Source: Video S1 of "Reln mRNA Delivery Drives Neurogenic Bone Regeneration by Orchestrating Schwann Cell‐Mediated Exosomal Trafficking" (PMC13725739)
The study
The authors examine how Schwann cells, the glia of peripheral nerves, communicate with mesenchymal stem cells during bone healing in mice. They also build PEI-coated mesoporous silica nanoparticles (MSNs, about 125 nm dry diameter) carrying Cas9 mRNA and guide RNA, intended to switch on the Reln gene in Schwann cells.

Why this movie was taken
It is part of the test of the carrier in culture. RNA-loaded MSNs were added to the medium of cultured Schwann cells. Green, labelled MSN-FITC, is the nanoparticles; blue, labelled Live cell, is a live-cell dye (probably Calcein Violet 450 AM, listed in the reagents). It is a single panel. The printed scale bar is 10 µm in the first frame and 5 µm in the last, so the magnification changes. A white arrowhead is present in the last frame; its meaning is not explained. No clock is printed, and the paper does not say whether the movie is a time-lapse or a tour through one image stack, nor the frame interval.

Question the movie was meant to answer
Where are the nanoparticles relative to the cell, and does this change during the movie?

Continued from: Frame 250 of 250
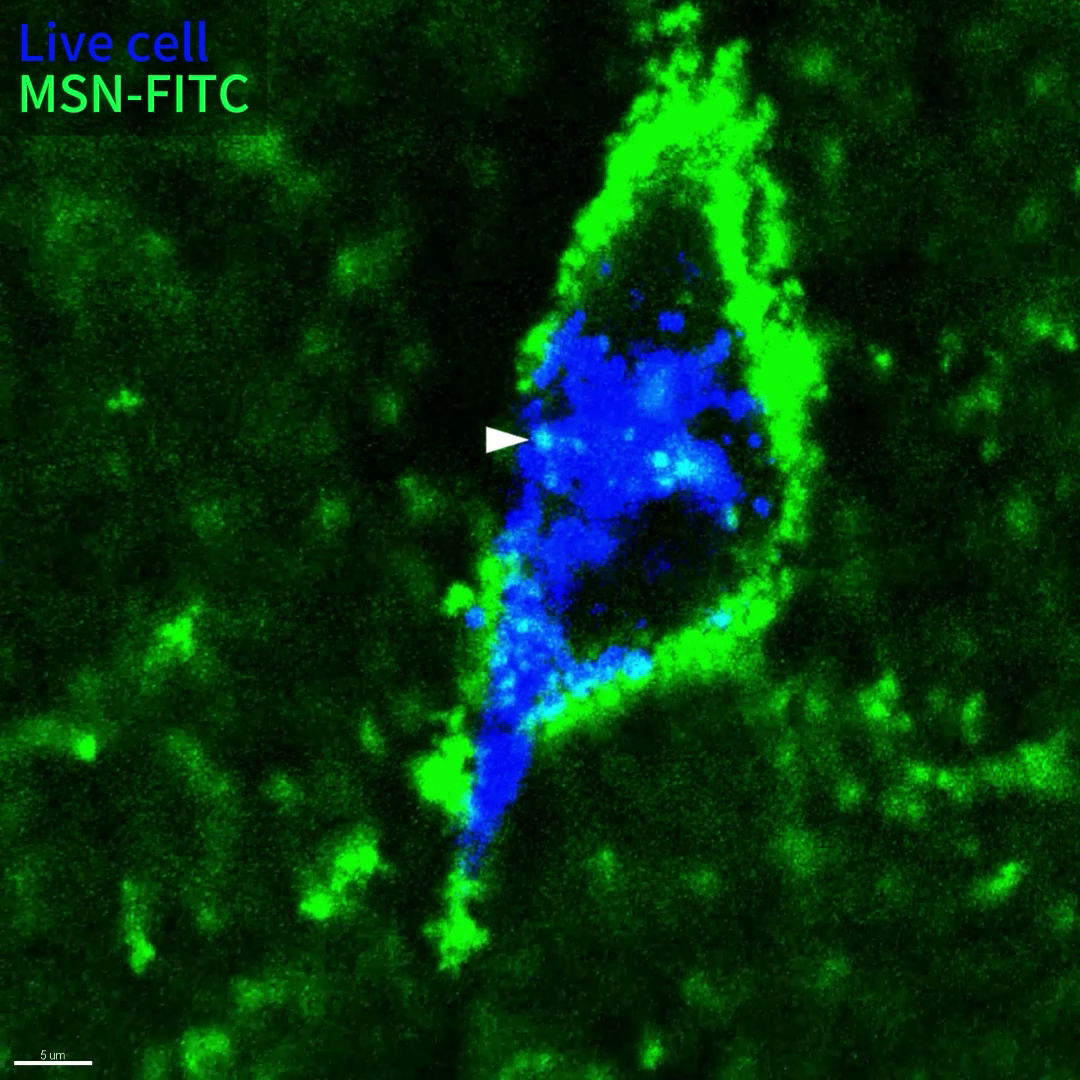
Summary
The Schwann cell binds RNA carriers at its boundary while dye-filled bodies rearrange beneath them. PEI's positive charge probably promotes this adhesion; in other cells endocytosis follows, and RNA must then escape the endosome.

No clock is given, so only frame numbers order events. From frames 1 to 93 one recorded moment is apparently held and enlarged, with the thick MSN-FITC coat and several double-signal spots already present. New arrangements appear at frames 94, 113, 133, 153, 171, 191, 211, 230 and 250, each held for about 18–20 frames, so the movie probably shows ten recorded moments. Dye bodies shift by about 0.5–2 µm per step beneath a nearly fixed coat. The dish-bound clumps keep their pattern and sharpness throughout while the dye pattern drifts steadily away from its start, so elapsed time is much likelier than a tour through focus, though small focal changes could contribute. The marked spot fades at frame 133 and returns at 153. If it is one body, it ends roughly 4 µm from its start, mostly toward the broad end along the edge. Where dye meets the hollow, two carrier-rich bodies draw together from about 2.4 to 1.4 µm apart by frame 171 and then stay distinct.

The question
The movie answers partly. Most cell-associated MSN-FITC lies at the cell boundary, and this hardly changes between frames 1 and 250. MSN-FITC within the central dye region shows no clear rise either, so no net uptake is detected. A minority overlaps dye-filled bodies, notably beside the hollow in frames 93, 133, 210 and 250. Some of these carriers travel up to 2 µm in a step while those in the coat stay fixed, which favours carriers in endosomes or lysosomes, but particles above, below or in membrane folds are not excluded. Small changes do occur: the marked spot moves, fades and regains signal in frames 94–250, without sustained inward travel. No carrier is seen crossing from coat to interior, so binding is well supported, internalisation plausible and entry unseen. RNA release and Reln activation were not tested.

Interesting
1. The live dye occupies granules and leaves the broad end largely empty. Organelles may have sequestered it, or the broad end may be a thin or vacuolated region. I am fairly confident of the pattern, not its cause. Lysosomal, membrane and nuclear markers in z-stacks would test this and identify the hollow.

2. A double-signal body on the far flank of the hollow stays within about 0.5 µm of its place while neighbouring dye bodies move (frames 93–250), whereas the smaller carrier-rich body on the opposite side travels about 1.7 µm between frames 113 and 171. The fixed one could be a tethered lysosome holding carriers, where RNA might be trapped, or a surface cluster as immobile as the coat; the mobile one is harder to explain as a surface cluster. Confidence is moderate. Quenching external FITC, LAMP1 imaging, labelled RNA and an endosomal-escape reporter would separate these.

3. Carrier clumps continue tens of micrometres beyond the dye-filled process, roughly in line with it (frame 1). They could coat a thin, dye-poor process or retraction fibres, offering extra binding area, or be chance debris. Confidence is low, since clumps occur elsewhere. A membrane dye and cell-free controls would test it.

